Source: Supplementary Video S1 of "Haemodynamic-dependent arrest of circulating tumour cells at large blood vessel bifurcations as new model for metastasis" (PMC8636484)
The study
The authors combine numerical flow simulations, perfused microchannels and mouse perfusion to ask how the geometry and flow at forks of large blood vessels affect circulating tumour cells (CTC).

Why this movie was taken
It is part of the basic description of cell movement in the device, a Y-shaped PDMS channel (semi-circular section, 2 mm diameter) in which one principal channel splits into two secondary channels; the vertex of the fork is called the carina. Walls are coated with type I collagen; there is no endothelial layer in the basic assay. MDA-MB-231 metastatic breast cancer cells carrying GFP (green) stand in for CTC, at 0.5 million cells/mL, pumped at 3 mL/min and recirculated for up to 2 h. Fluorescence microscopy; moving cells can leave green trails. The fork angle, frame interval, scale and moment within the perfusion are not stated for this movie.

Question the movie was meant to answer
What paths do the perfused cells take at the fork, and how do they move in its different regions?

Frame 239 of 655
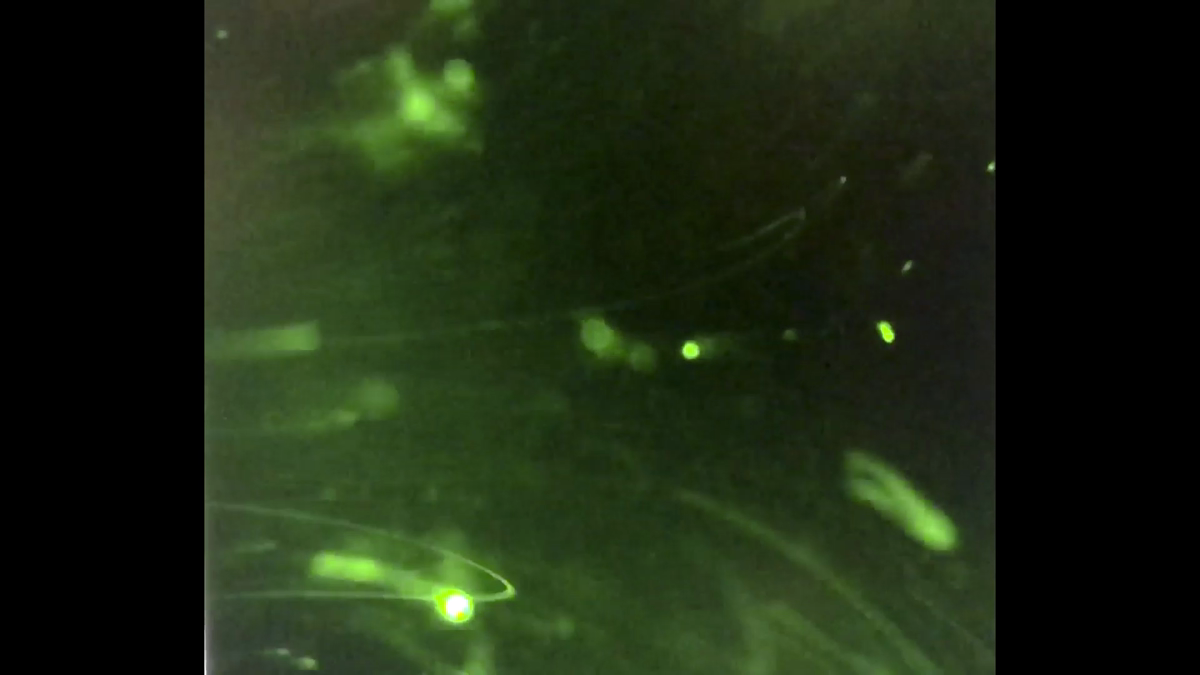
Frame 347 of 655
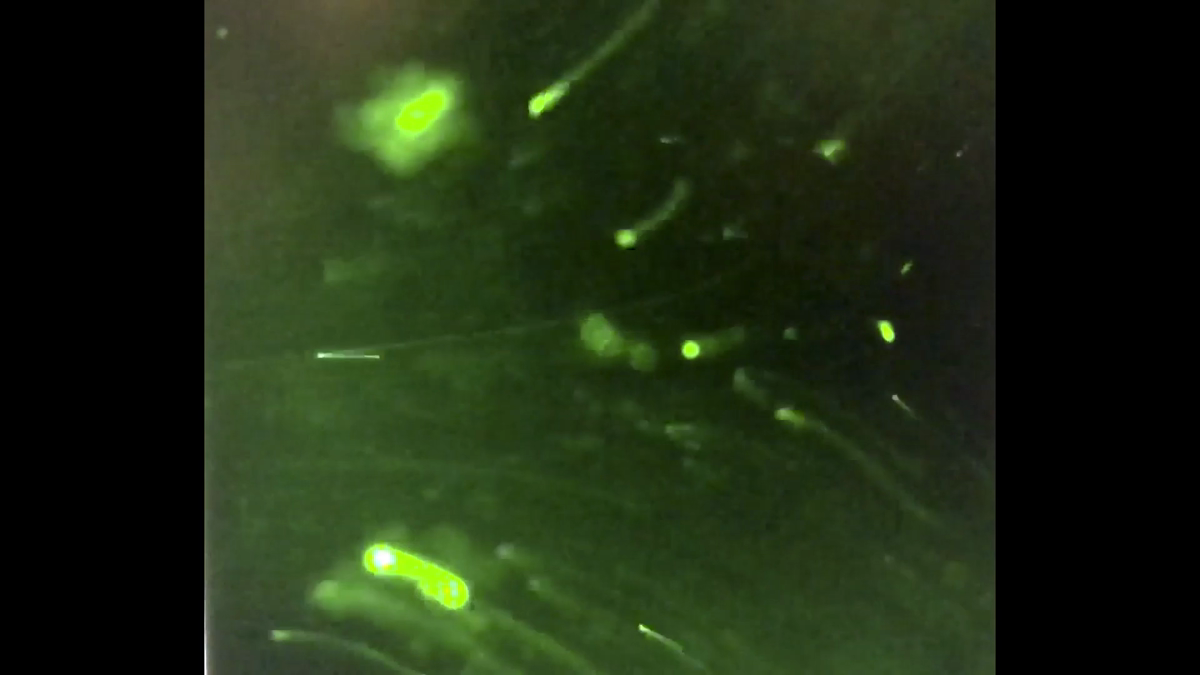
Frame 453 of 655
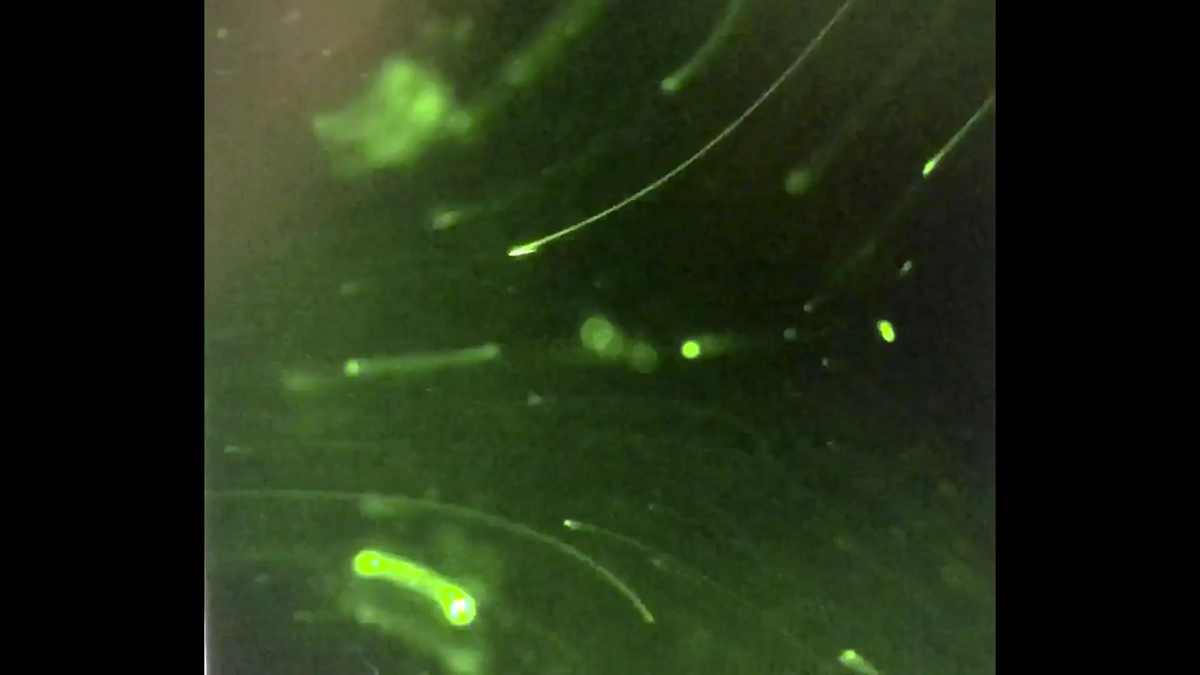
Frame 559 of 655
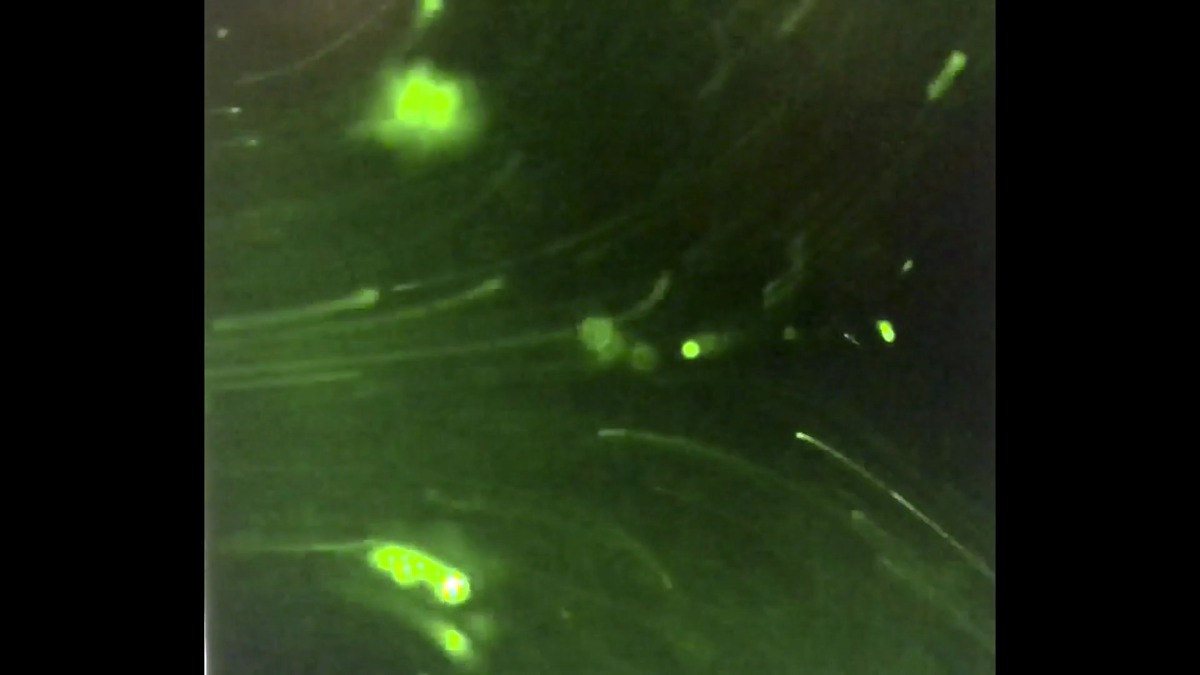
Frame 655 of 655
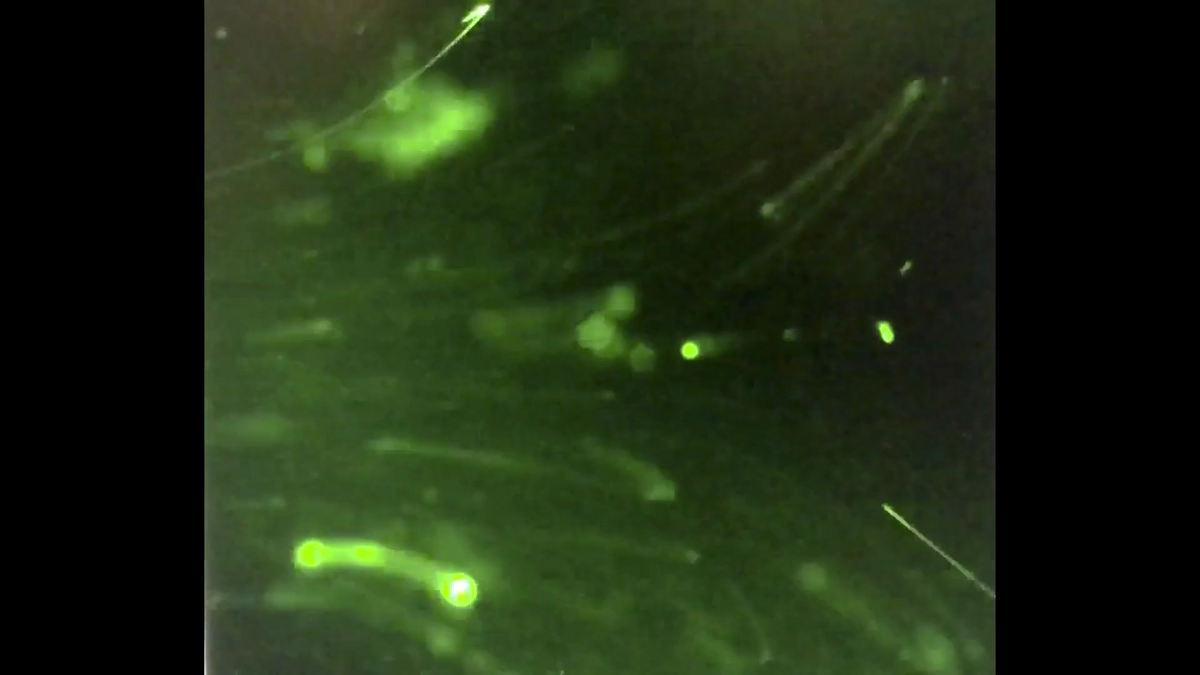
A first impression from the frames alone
Two side clumps persist at mirror positions and swing in step without leaving. A bright clump and a more diffuse one stay on opposite sides of the midline, at similar distances upstream of the carina, while free cells are replaced around them. Both move back and forth with the pulse but show no lasting displacement. Two chance tethers would not be expected to mirror each other. Inference: paired slow or recirculating regions ahead of the fork could hold cell aggregates in suspension, giving a reservoir of clusters near the wall. Loose tethering to the wall remains possible.

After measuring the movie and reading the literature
Two swinging cell clumps flank the fork
In one movie, two clumps of fluorescent tumour cells swing in step on either side of a forked channel while other cells pass by; they may hang from the channel surface by a flexible attachment, but no attachment can be seen and nothing shows that the flow traps them.

What cannot be tested comes first. Whether the clumps are attached, and where, needs a pump stop, depth imaging and a second device; none exists in these files. What follows is one pair of objects in one movie.

The observation holds. Two groups of green tumour cells stay on opposite sides of the fork in 226 of 226 measured frames; the same rules find 0 and 1 in empty control boxes. Their patterns recur over 24 to 144 frames while those at two free-cell sites are lost, and a stuck cell gives the expected high value. They swing in step: correlation 0.88 along the channel, opposite sideways, against 0.60 for the best chance alignment. That needs only a shared pulse and streamlines that part at the fork.

Three corrections. The lower 'clump' is mostly one compact object drawn out by long exposure. If the Fig. 1G scale is right, both lie nearer the midline than the side walls. And they are not strictly fixed: their slow positions wander together by about 30 px, while a stuck cell has an x s.d. of 0.46 px.

The suggested cause, paired recirculating regions holding aggregates, is not supported. The clumps show no difference between forward and backward strokes (p=0.24 and 0.74), and 0 of 196 frames show an open loop in the lower streak, although a narrow loop or one in depth would be missed. Figs. 1D and 1E show what appears to be the same field, recognised by its stuck cells, without comparable clumps. The paper's steady simulations place slow flow at the carina, but do not test a pulsing flow.

I prefer flexible attachment to the surface, at about 70%. It fits persistence, retraced paths and absence at other moments, but no anchor is seen and free slow cells near a surface remain possible; the shared wander suits either. The mirror arrangement is one pair chosen after viewing, and a fainter swinging streak below the lower clump has no clear upper partner. Mirrored mould ridges such as those in Fig. 1F could favour such sites.

The paper prints the clumps in Fig. 1G without marking or discussing them. The nearest mechanism I opened is bacterial flocs that adhere and are sheared by flow. What is left as new is a description: tumour-cell groups can persist away from the carina in this device. It is a modest, ordinary result.

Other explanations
1. Paired flow traps or recirculation ahead of the fork (about 12%). For: near-mirror sites, almost equal vertex distance, correlated slow wander. Against: no stroke asymmetry and no open loop in the image plane; sites without comparable clumps in Figs. 1D/1E; the paper's steady simulations (Re<100) put low velocity at the carina, but do not test pulsatile flow, so they do not exclude this.
2. Untethered slow cells near a surface with little net drift (about 16%). For: the whole field oscillates; slow wander is shared. Against: no lasting drift over 450 frames while neighbours at sampled sites are replaced.
3. Attachment at mirrored mould ridges (a variant inside the 70%, about 10-15 points of it). For: V-shaped ridges in Fig. 1F. Against: not visible in this movie; a different image.
4. Artefact: reflection or camera shake (about 2%). Against: stuck-cell s.d. 0.46 px; the clumps differ in shape and focus.
Mirror symmetry is weak: n=1 pair, chosen afterwards, each site about 100 px across. At the Fig. 1G scale bar (about 0.96 um/px, by hand) a stuck 18-px cell is about 17 um and the clumps lie about 0.2 mm from the midline of a 2-mm channel, so not near the side walls; bars in 1D/E and 1G disagree by about 1.6-fold.

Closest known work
Nearest, opened: PMC8636484 (source): same field, clumps printed in Fig. 1G but not discussed; reports arrest at the carina. Nearest in mechanism, opened (passages): PMC4538384, bacterial flocs adhere to a micropillar wall and are sheared into streamers; same attach-then-deform idea, but bacteria, creeping flow and pillars. PMC13197843 (abstract seen; a text word search gave no match): breast cancer clusters break up at capillary-size forks; different scale, no long residence. Abstracts only: PMC8230032 and PMC4928115, neutrophil tethers up to about 20-30 um; PMC4891134, deliberate lipid tethering of breast tumour cells. Left as new: only the description of two persistent, in-step tumour-cell groups off the carina in one device; attachment itself is not shown. Vortex capture in branching junctions is a lead from memory; searches found no open paper.

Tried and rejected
Clumps at the outer corners of the fork: considered from Video 2; Fig. 3C and the Fig. 1G bar put corners about 1.5 mm upstream and 1 mm lateral, clumps at about 0.45 and 0.2 mm. First vertex fit failed (x=6040) and was replaced. Pulse rate in Hz not claimed: frame interval unstated, 7.5-frame line may be aliased. Growth during the clip: excess light over fifths 11.7 to 12.6 (lower), 8.0, 9.6, 10.2, 8.7, 8.8 (upper); saturation and passing cells make this inconclusive. Stroke-direction loop test: no difference in either clump. The persistence map is coarse and would miss a small resident cell.

